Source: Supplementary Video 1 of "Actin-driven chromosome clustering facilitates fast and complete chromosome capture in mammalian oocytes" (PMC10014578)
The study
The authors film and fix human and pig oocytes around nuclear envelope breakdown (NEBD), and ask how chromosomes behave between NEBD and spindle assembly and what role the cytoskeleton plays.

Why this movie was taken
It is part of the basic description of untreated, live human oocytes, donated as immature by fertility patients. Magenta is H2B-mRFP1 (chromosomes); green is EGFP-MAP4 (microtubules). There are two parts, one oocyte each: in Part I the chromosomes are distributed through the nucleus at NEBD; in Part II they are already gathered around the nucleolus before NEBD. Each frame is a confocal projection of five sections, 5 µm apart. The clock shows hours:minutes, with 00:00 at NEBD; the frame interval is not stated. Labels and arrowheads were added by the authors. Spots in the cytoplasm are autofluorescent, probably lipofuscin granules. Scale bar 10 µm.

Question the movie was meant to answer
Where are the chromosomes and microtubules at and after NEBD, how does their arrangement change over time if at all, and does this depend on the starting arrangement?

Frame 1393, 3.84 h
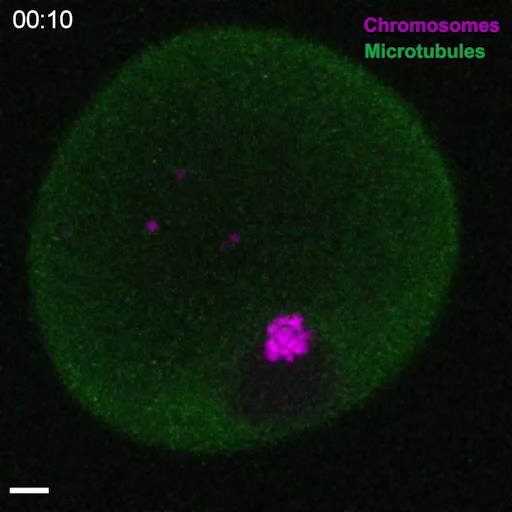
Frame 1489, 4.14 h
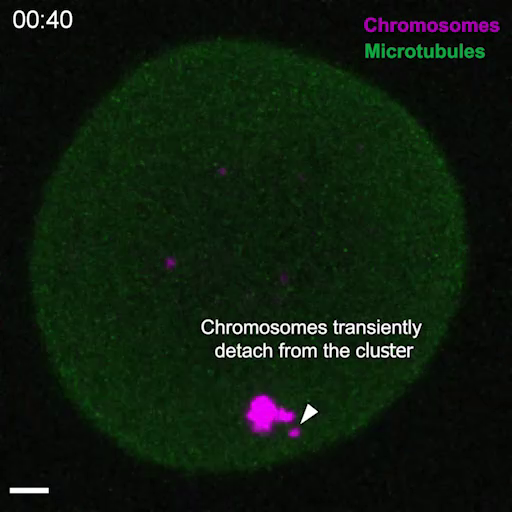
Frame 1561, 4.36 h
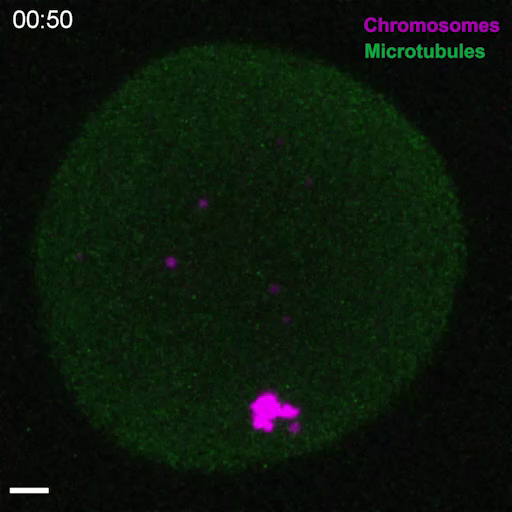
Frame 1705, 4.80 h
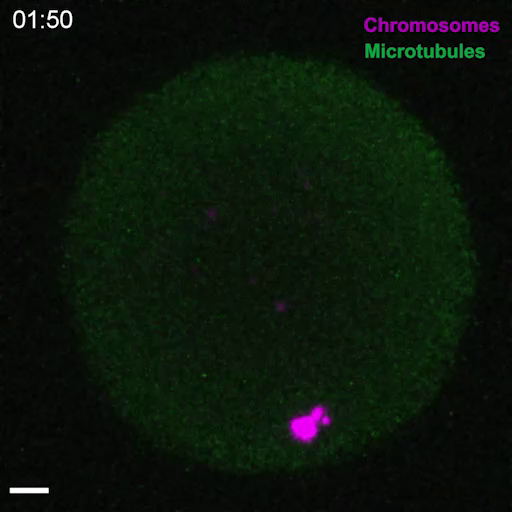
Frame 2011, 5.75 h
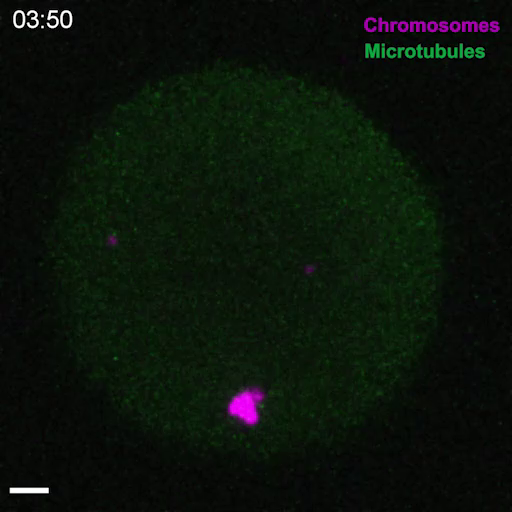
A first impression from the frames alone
Strays form an ordered, beaded chain that follows the cluster and merges back, like a tether or a coalescing droplet. Seen: one body separates beyond an arm at 00:40, touches the arm again by 01:00, then two successively smaller bodies trail from the main mass at 02:30–03:00, with their order apparently kept. By 03:30 the trailing material is against the mass. Meanwhile the main mass rounds, and the tail turns from pointing along the cortex to pointing toward the cell interior. No MAP4 fibre reaches it. The return is noted already; what merits a second look is the beaded order together with rounding and necking. Inference: either an unlabelled filament or chromatin link holds the beads, or sticky chromosome surfaces coalesce as Ki-67-dependent clusters do in other cells. Focus and rotation could mimic parts of this.

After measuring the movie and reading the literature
Stray chromosomes stay with the cluster, then rejoin
In one human egg cell, chromosome material that left the main cluster stayed close by for almost three hours, turned together with it for part of that time and then rejoined it, but the movie does not show what holds it there.

Human oocytes wait hours between nuclear envelope breakdown and spindle assembly and must hold their chromosomes together. In the second oocyte of this movie a compact cluster throws out an arm and a separate body at 40 min, which the authors label as transient detachment. The first reader saw a beaded, ordered chain that follows the cluster and merges back.

What could not be tested comes first. F-actin, lamina, kinetochores and Ki-67 are not visible here, depth is coarse, and nothing was cut or depleted. The event was seen in one oocyte: 1 of 2 human oocytes in this movie and 0 of 3 other movies opened. Bodies that join in Videos 2 and 3 do so for the first time.

The stray, the two-body tail, core rounding and return are there. The fixed order is not: bead 2 lies on one side of bead 1 in 6 images and on the other in 6, with a gap of two time points between. In 5 of 12 images there is hardly a dip between the beads, so they may touch or be one long bivalent.

A check made after my first draft went against my reading of freely tumbling strays. The beads stay 2.9–4.7 µm apart in all 12 images. From 140 to 190 min the core and both beads turn clockwise by 52, 47 and 40 deg, while cytoplasmic granules show no such turn. So the strays do follow the cluster, and "follows" in the first report is partly right. Earlier, part of the arm's swing is also the cluster turning.

What couples them is open. Red signal in the inner gap is explained by blur at 160–190 min, exactly when they turn together, with a small excess earlier. A thin link would be missed. Missing MAP4 fibres mean little, since the known cage is not detected either. The paper shows lamina remnants around two separate bodies in a human oocyte at about 1 h, a microtubule cage and F-actin around human clusters. Any could hold the strays, but the lamina is already fragmentary after 1 h.

In one drugged porcine oocyte, a near bead joins after lamin signal is gone, while a far body does not. Most of that approach happened with lamina present, and adhesion was not tested.

Overall: detachment is real and already labelled by the authors; a chain with kept order is not supported; coupling is seen in one oocyte; its cause cannot be told.

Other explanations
1. Direct tether, chromatin or unlabelled filament (about 15%, raised from 10%).
For: co-turning and constant bead separation; red signal in the inner gap exceeds summed blur by +29 and +12 at 130 and 150 min.
Against: -3, -14, -19, -14 at 160–190 min, when co-turning is seen. The test is rough; a thin link or an actin cable would be missed.

2. Sticky surfaces, Ki-67-like (about 25% as a contributor; overlaps with the best account).
For: beads seem to touch at 80 and 160–190 min. In Video 4 part III (1 oocyte, nocodazole + cytochalasin D) a bead's gap goes from 1.5 µm at 01:40 to 0.4 µm at 03:20 and is joined from 03:30, with no detectable lamin after 02:20.
Against: there the gap closed from 2.4 to 1.0 µm while lamin was still visible; the bead met the threshold outline at 02:30 and was apart again at 02:40; a larger body moved from 7 to 10 µm away and never joined. Other species; Ki-67 untested.

3. Focus or roll artefact (about 20% for gaps and side change, under 5% for the stray). Bodies dim or vanish at 90 and 120–130 min, granules fade and the cell outline shrinks.

4. Two beads are one elongated bivalent (about 25% for 150–190 min). For: little dip at 160–190. Against: clear dip at 100–110 (54, 74) and 40 (152).

5. Autofluorescent granule (about 5%). The authors label it as chromosomes and the inner bead is as bright as the cluster.

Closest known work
Nearest: PMC10014578 (source; opened in passages and six figures). Same: transient detachment is labelled, and late gathering by microtubule loops and lamina coalescence are described. Left as new: only a measurement in one oocyte, that the strays and the core turn together at 140–190 min and the bead separation stays 2.9–4.7 µm; and that the order is not kept.

- PMC8786303 (Ki-67 review, opened by keyword): chromosome surfaces keep apart early in mitosis and coalesce at exit; no oocyte passage returned.
- PMC9151767 (rRNA with Ki-67, opened by keyword): prevents clustering in mitotic prometaphase; no oocyte passage returned.
- PMC6789129 (human oocyte actin and microtubules, opened by keyword): fixed cells; no stray between NEBD and spindle assembly in the passages seen.
- PMC6080919 (starfish F-actin patches) and PMC12857182 (extrachromosomal DNA tethering in mitosis): search openings only, not opened.
My one search for interchromosomal tethers gave none in human oocytes; that is not proof of absence.

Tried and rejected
- Kept bead order: rejected; 6 images on one side, 6 on the other.
- My own first reading, strays that tumble freely around the core: rejected for 140–190 min by co-turning.
- My own first claim that strays rejoin in 3 of 3 other movies: withdrawn; those are first joinings or a drugged oocyte.
- Whole-cell in-plane rotation: does not explain 150–190 min (granules about 19 to 13 deg) nor 50–70 min; granule identity at 70 min is uncertain. At 110–140 min the granule axis and bead 1 turn the same way (about 29 and 21 deg), so it may explain that part.
- Constant visible H2B link in the inner gap: not supported.
- "No MAP4 fibre" as evidence: rejected.
- Video 3 timepoint montage failed; judged only from a check.
- Cannot be run here: laser cut, Ki-67 depletion, F-actin or lamina imaging, full depth.

